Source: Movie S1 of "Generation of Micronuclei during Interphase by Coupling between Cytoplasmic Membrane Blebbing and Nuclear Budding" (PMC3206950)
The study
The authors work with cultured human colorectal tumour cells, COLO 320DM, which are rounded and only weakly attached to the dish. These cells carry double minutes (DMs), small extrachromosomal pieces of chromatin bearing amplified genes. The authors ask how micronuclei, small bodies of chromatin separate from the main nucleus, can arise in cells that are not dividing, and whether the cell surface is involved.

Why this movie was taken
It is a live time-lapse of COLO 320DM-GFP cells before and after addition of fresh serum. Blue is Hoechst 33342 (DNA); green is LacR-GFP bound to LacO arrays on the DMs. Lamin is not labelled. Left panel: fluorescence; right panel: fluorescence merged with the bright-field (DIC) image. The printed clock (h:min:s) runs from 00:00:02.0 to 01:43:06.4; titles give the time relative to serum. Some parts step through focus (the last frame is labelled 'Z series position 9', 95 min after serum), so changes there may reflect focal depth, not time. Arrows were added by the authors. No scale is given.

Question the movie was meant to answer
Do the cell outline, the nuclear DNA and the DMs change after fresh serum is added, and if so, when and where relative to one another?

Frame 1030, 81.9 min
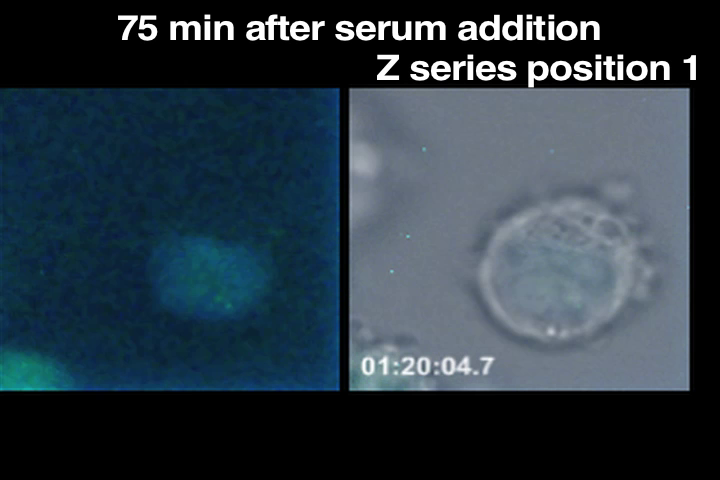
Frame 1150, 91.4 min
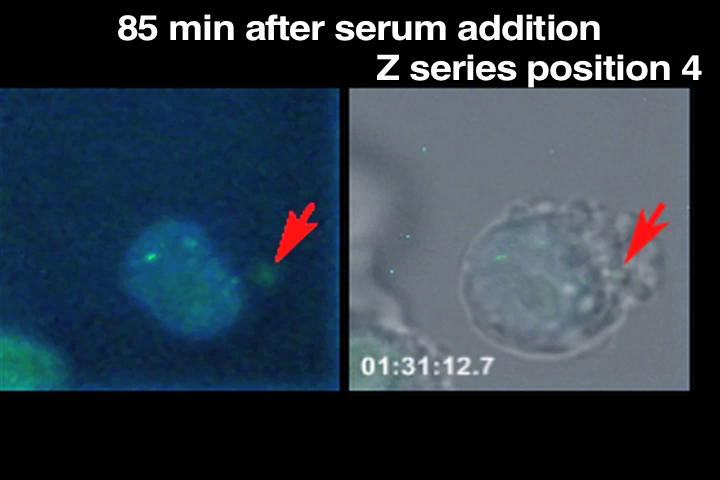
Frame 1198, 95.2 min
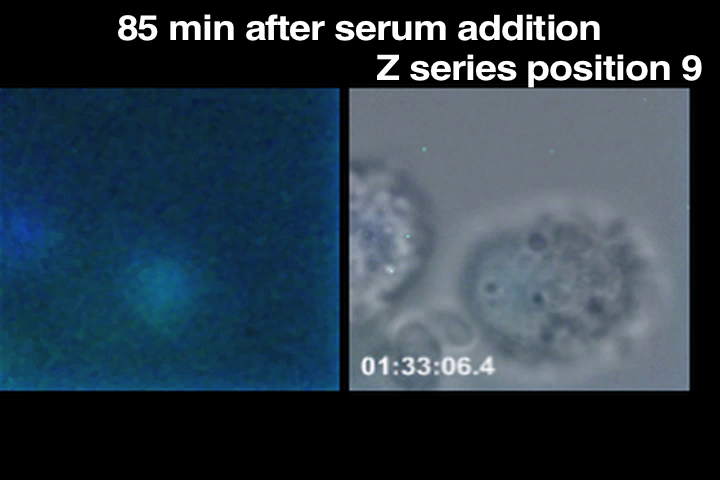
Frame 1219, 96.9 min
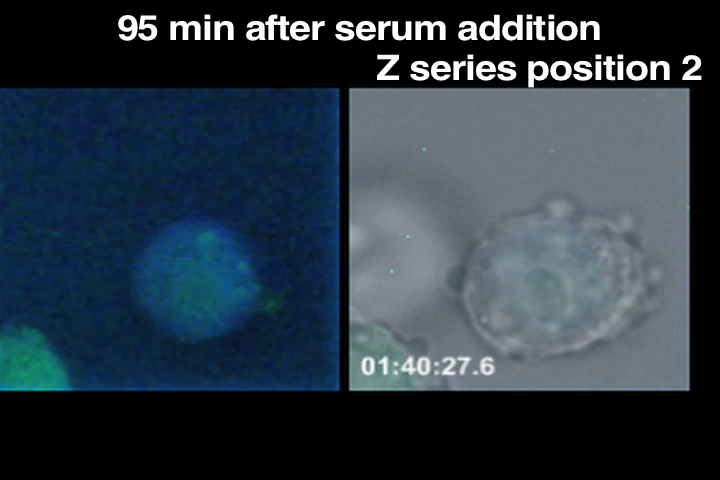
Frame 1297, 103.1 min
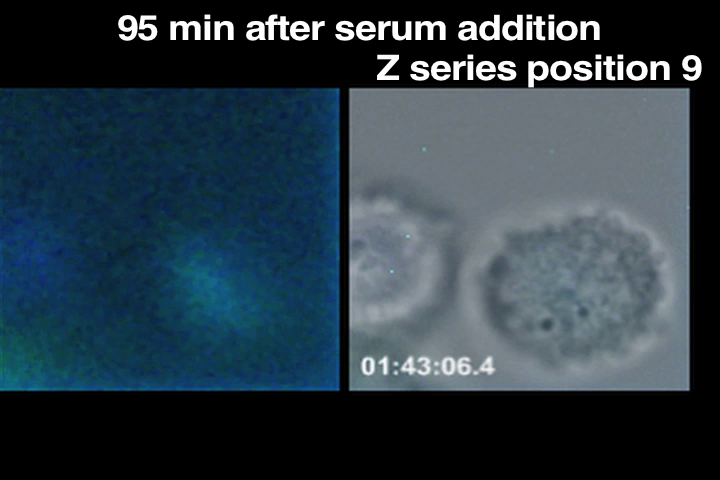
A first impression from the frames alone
A faint DNA-bearing arm points from the nucleus to the DM body late, suggesting a long-lived tether. Seen: at 95 min (position 6) the slanted nuclear profile carries a faint arm with Hoechst and LacR-GFP toward the body, which at lower levels lies across a gap. At position 2 the LacR-GFP outline of the nucleus tapers to a corner aimed at it. Inference: the apparent micronucleus may remain joined by a chromatin or envelope bridge for over an hour. Out-of-focus light from the body could imitate part of the arm.

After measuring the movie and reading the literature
Late "tether" to micronucleus is explained by blur
In the one cell filmed, a faint green arm seems to join the nucleus to a nearby body of amplified DNA 95 minutes after serum, but out-of-focus light from the two objects is enough to produce it and no DNA signal stands out in it, so it is not evidence of a lasting link, although a thin one cannot be excluded.

The question is whether a body rich in double minutes, seen outside the nucleus from 25 min after serum, is still joined to it at 95 min. No label in this movie can test continuity directly, and there is one cell and no second movie.

The green arm is real. LacR-GFP just outside the nucleus is brightest toward the body in 5 of 5 planes tested at 95 min. The corner at position 2 is in green only. The DNA in the arm is not confirmed: Hoechst toward the body exceeds the spread of other angles in 0 of 5 planes, although it is mildly high in three.

Blur is sufficient. With the gap left out of the fit, a model in which nucleus and body blur into neighbouring planes accounts for the gap in 6 of 6 planes at 95 min, within 1.2 SD. A simpler model succeeds in 5 of 6 and leaves about 3 SD at position 4. Ten to thirty minutes earlier, with the body in focus, the gap falls to 0-3 units beside peaks of about 45-62.

Some measurements go the other way. At 85 min, position 5, arm-like green exceeds both models by about 2.5 SD, so a link sloping out of the focal plane is possible. The tests are also coarse: at 95 min, position 6, a synthetic bridge at half nuclear brightness scores only 1.3 SD in the stack model, and at 85 min, position 2, only 1.1 SD. The valley measure there is somewhat better. A thin stalk would be missed.

The idea is not new. The paper shows thin chromatin stalks in fixed and live cells, and its model in Fig. 7E draws the micronucleus still joined by a short stalk after the bleb retracts. Stalked buds fall to 2 of 110 large blebs at 60 min, but that count leaves out micronuclei outside blebs. Fig. S3 shows this cell with the body apart and omits the 95 min stack. Nuclear blebs that stay attached for hours are known in other cells.

Verdict: seen, a green feature in one cell; not seen, DNA within it; untested, any membrane or chromatin continuity. The arm is best read as defocus (about 60%). It does not support a long-lived tether in this cell, and it does not rule one out. The remaining new case, renewed contact at 95 min, is unlikely and would need deconvolved stacks with lamin and membrane labels.

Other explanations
1. A thin or sloping chromatin stalk below detection, present throughout (about 25%). For: the paper shows stalks in other cells and its model draws one persisting after the bleb retracts; excess at 85 min position 5 and, in one model, 95 min position 4. Against: no Hoechst ridge; near-empty gaps at 65-85 min in focus, though these exclude only a broad in-plane bridge of about half nuclear brightness.

2. New contact or start of re-entry at 95 min (about 12%). For: body-to-nucleus distance falls from 24-28 px (65 min position 6, 75 min) and 19-29 px (85 min) to 17-21 px (95 min); Fig. S2 shows a camptothecin-induced bud that appears to merge with a nucleus. Against: the distances overlap, the whole-stack model needs no added light, and the movie ends.

3. Membrane or envelope tube without DNA (about 3%). For: diffuse nuclear LacR-GFP could fill it. Against: no excess green at 95 min in the stack model; no membrane label.

4. Compression or noise alone: rejected for green (rank 1 in 5 of 5 planes); enough for the blue.

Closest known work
PMC3206950 (source, opened in full): nearest. Same cells, stalks seen fixed and live, and Fig. 7E draws a stalk kept after retraction. Left as new: only a direct view of such a stalk 95 min after serum, which this movie does not establish.

PMC2851613 (opened at passages): HeLa H2B-GFP; buds form long after mitosis and can detach as micronuclei. Differs: hydroxyurea, no DM label.

PMC13761373 (opened at passages): nuclear blebs last hours, until mitosis or reabsorption (13.1 h in HT1080). Differs: broad blebs in MEF and HT1080, no separate DM body.

PMC9894866 (opened at passages): "tether" there means cGAS binding nucleosomes; not relevant.

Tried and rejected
Automatic spot finding lost the body in some planes; hand-seeded positions were used. A Gaussian fit including the gap pixels over-predicted the gap and was replaced by a far-side fit. That fit over-predicts several earlier planes (25 min position 5, -15.6; 35 min position 3, -12.5; 55 min position 5, -12.2; 65 min position 7, -11.8; 85 min position 2, -17.4), so it can hide real light. The whole-stack model was added because of this; it has structured residuals inside and around the nucleus, fits gain separately in each plane, and is insensitive at position 6. I first used 85 min position 5 as a blur-only control; both models leave excess there, so that argument is withdrawn. My earlier detection limit of 30-40% of nuclear brightness was too optimistic. Chroma subsampling as a cause of false blue was not shown.

